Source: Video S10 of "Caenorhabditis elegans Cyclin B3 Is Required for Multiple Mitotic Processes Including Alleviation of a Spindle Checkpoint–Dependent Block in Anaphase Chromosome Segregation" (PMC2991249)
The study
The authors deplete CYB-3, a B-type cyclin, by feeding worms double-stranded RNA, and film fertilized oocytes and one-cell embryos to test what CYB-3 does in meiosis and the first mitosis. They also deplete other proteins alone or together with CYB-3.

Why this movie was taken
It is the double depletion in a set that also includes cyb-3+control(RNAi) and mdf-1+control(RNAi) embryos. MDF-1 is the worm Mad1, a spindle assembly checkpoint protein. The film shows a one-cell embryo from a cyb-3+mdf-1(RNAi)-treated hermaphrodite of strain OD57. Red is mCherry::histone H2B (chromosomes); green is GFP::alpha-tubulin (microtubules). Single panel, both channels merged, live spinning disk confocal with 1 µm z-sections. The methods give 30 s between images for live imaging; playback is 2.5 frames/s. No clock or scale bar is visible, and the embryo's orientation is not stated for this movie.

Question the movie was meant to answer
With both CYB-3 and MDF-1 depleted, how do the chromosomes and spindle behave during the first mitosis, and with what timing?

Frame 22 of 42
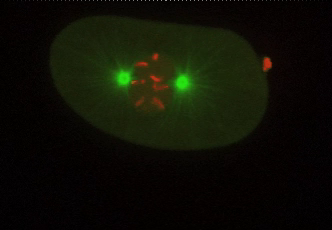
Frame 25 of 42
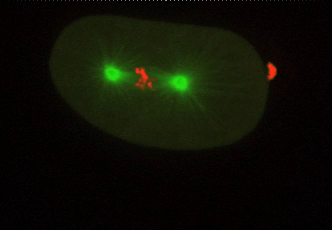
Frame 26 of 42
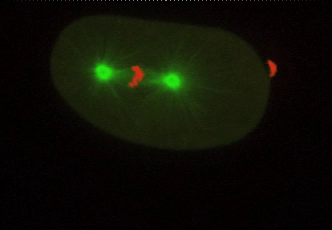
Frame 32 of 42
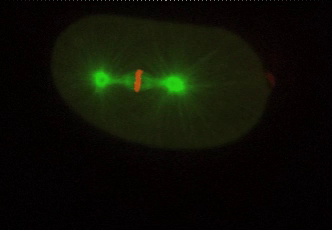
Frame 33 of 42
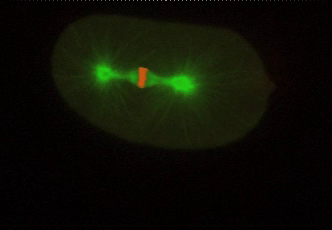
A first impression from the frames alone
Anaphase is late after both depletions although the plate is tight and the checkpoint protein is targeted. Seen: envelopes leak at frame 22, the chromosomes form a thin straight plate by about frame 29-30, one plate remains at frame 33 and two sets appear at frame 34. That is about 6 min after breakdown if frames are 30 s apart. The earlier notes put separation about 3-3.5 min after breakdown in the companion control and mdf-1+control films, and find no clean separation in cyb-3+control. Inference: losing MDF-1 relieves the block to separation, but part of the delay does not depend on the checkpoint. CYB-3 may help activate APC or separase, help resolve sister cohesion, or help build spindle force. Several frames pass with an apparently aligned plate, so slow congestion is only part of the delay. Incomplete MDF-1 depletion remains possible.

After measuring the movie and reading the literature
Chromosomes still separate late without the checkpoint protein
In all three films examined of worm embryos depleted of cyclin B3 plus a checkpoint protein, chromosomes do separate but about twice as late after the nuclei break down as in two control films, which the source paper itself measured and plotted.

What cannot be tested here: the films show no MDF-1, BUB-1, securin or cyclin, and no checkpoint-null embryo was filmed live. The lateness is seen; its independence from the checkpoint and its mechanism are not.

In Video S10 the nuclei leak at frame 22, the chromosomes form one mass by frames 26-27 and a thin plate by 29-30, and two sets appear at frame 34. At the stated 30 s interval this is 6 minutes. The control takes 3 minutes by its own clock and MDF-1 depletion alone 3 to 3.5. CYB-3 depletion alone did not separate in the frames viewed. A second cyb-3+mdf-1 film and a cyb-3+san-1 film took about 6 and 6.5 minutes. So late separation is present in 3 of 3 double depletions and 0 of 2 controls.

The source paper already reports it: prometaphase stays long, there is a "brief metaphase delay", and the rescue is "significant but not complete". Figure 3D plots about 240 s plus 100 s for 17 embryos against about 115 plus 45 s, and Figure 5C shows sets apart at 6:00 rather than 3:00. S10 is typical. Table 1 repeats the test in an mdf-1 deletion.

Some results go against a checkpoint-independent reading. The deletion count, 7 of 14 in metaphase, does not differ significantly from 1 of 8 (p=0.17). In 35% of doubly depleted embryos the kinetochore and spindle defects were not suppressed, which leaves room for incomplete depletion. The text also gives about 240 s for separation in these embryos, less than Figures 3D and 5C show.

The finding underplays congression: about 69% of the excess in Figure 3D precedes the plate. The films are less clear: S10 depends on when the plate is called, and the san-1 embryo spends most of its delay at the plate.

A direct APC/C role for cyclin B3 is supported in Drosophila, in a paper that describes worm checkpoint loss as restoring normal anaphase onset. That mismatch is the only mildly interesting point. A decisive test would time plate formation and separation live in a checkpoint null with measured CYB-3 depletion, together with securin or cyclin B1 loss.

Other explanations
1. Residual MDF-1 after mixed feeding RNAi. For: knockdown unmeasured in these embryos; 35% not suppressed in Fig 4C; gk2 excess not significant. Against: similar lateness with san-1 (also RNAi, so the same weakness) and metaphase common in gk2. About 30% as main cause.
2. Slow congression explains all. For: about 69% of the excess in Fig 3D is prometaphase. Against: plotted metaphase is about twice control, and S11 spends 300 s at the plate. About 15% as sole cause.
3. Weaker CYB-3 knockdown when mixed. For: 20x diluted cyb-3 alone gives delayed anaphase, about 245 s. Against: cyb-3+control mixed with control bacteria still blocks (S8). Under 10%.
4. Direct APC/C activation by CYB-3. Compatible; supported in flies; untested here. About 25% as a contributor.
5. Timing artefact: under 5%. S10 agrees with Fig 3D and Fig 5C, though the text value of about 240 s does not.

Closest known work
Nearest: PMC2991249 (source, opened): same experiment and partial rescue, n=17 plus a deletion allele; nothing of the observation is left as new. Only the suggested APC/C or separase role is absent, and the film does not test it.
PMC7660922 (passages opened): Drosophila CycB3 activates APC/C; mad2 mutation does not rescue CycB3 loss, and it cites a delay persisting in mad2 mutant syncytial embryos. Same idea, different organism; it describes worm SAC loss as rescuing "normal anaphase onset", which the residual delay qualifies.
PMC3411242 (passages opened): three cyb-3 copies make worm anaphase onset variable and later, independent of MDF-1. Same readout and mdf-1(gk2); overdose rather than loss.

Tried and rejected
A first segmentation picked up polar bodies in companion films and was discarded for them; the seeded version detects the visible split in control S5 at frame 17. Repeated frames, splices and a wrong frame rate were considered and rejected. An earlier statement that congression is clearly the larger part in the films was narrowed: it holds for Fig 3D, is ambiguous in S10 and fails in S11. S6, S12 and S30-S32 were not opened (limit of 5). Searches returned no other paper timing cyb-3 loss in a checkpoint null that I opened; that is not proof of absence.

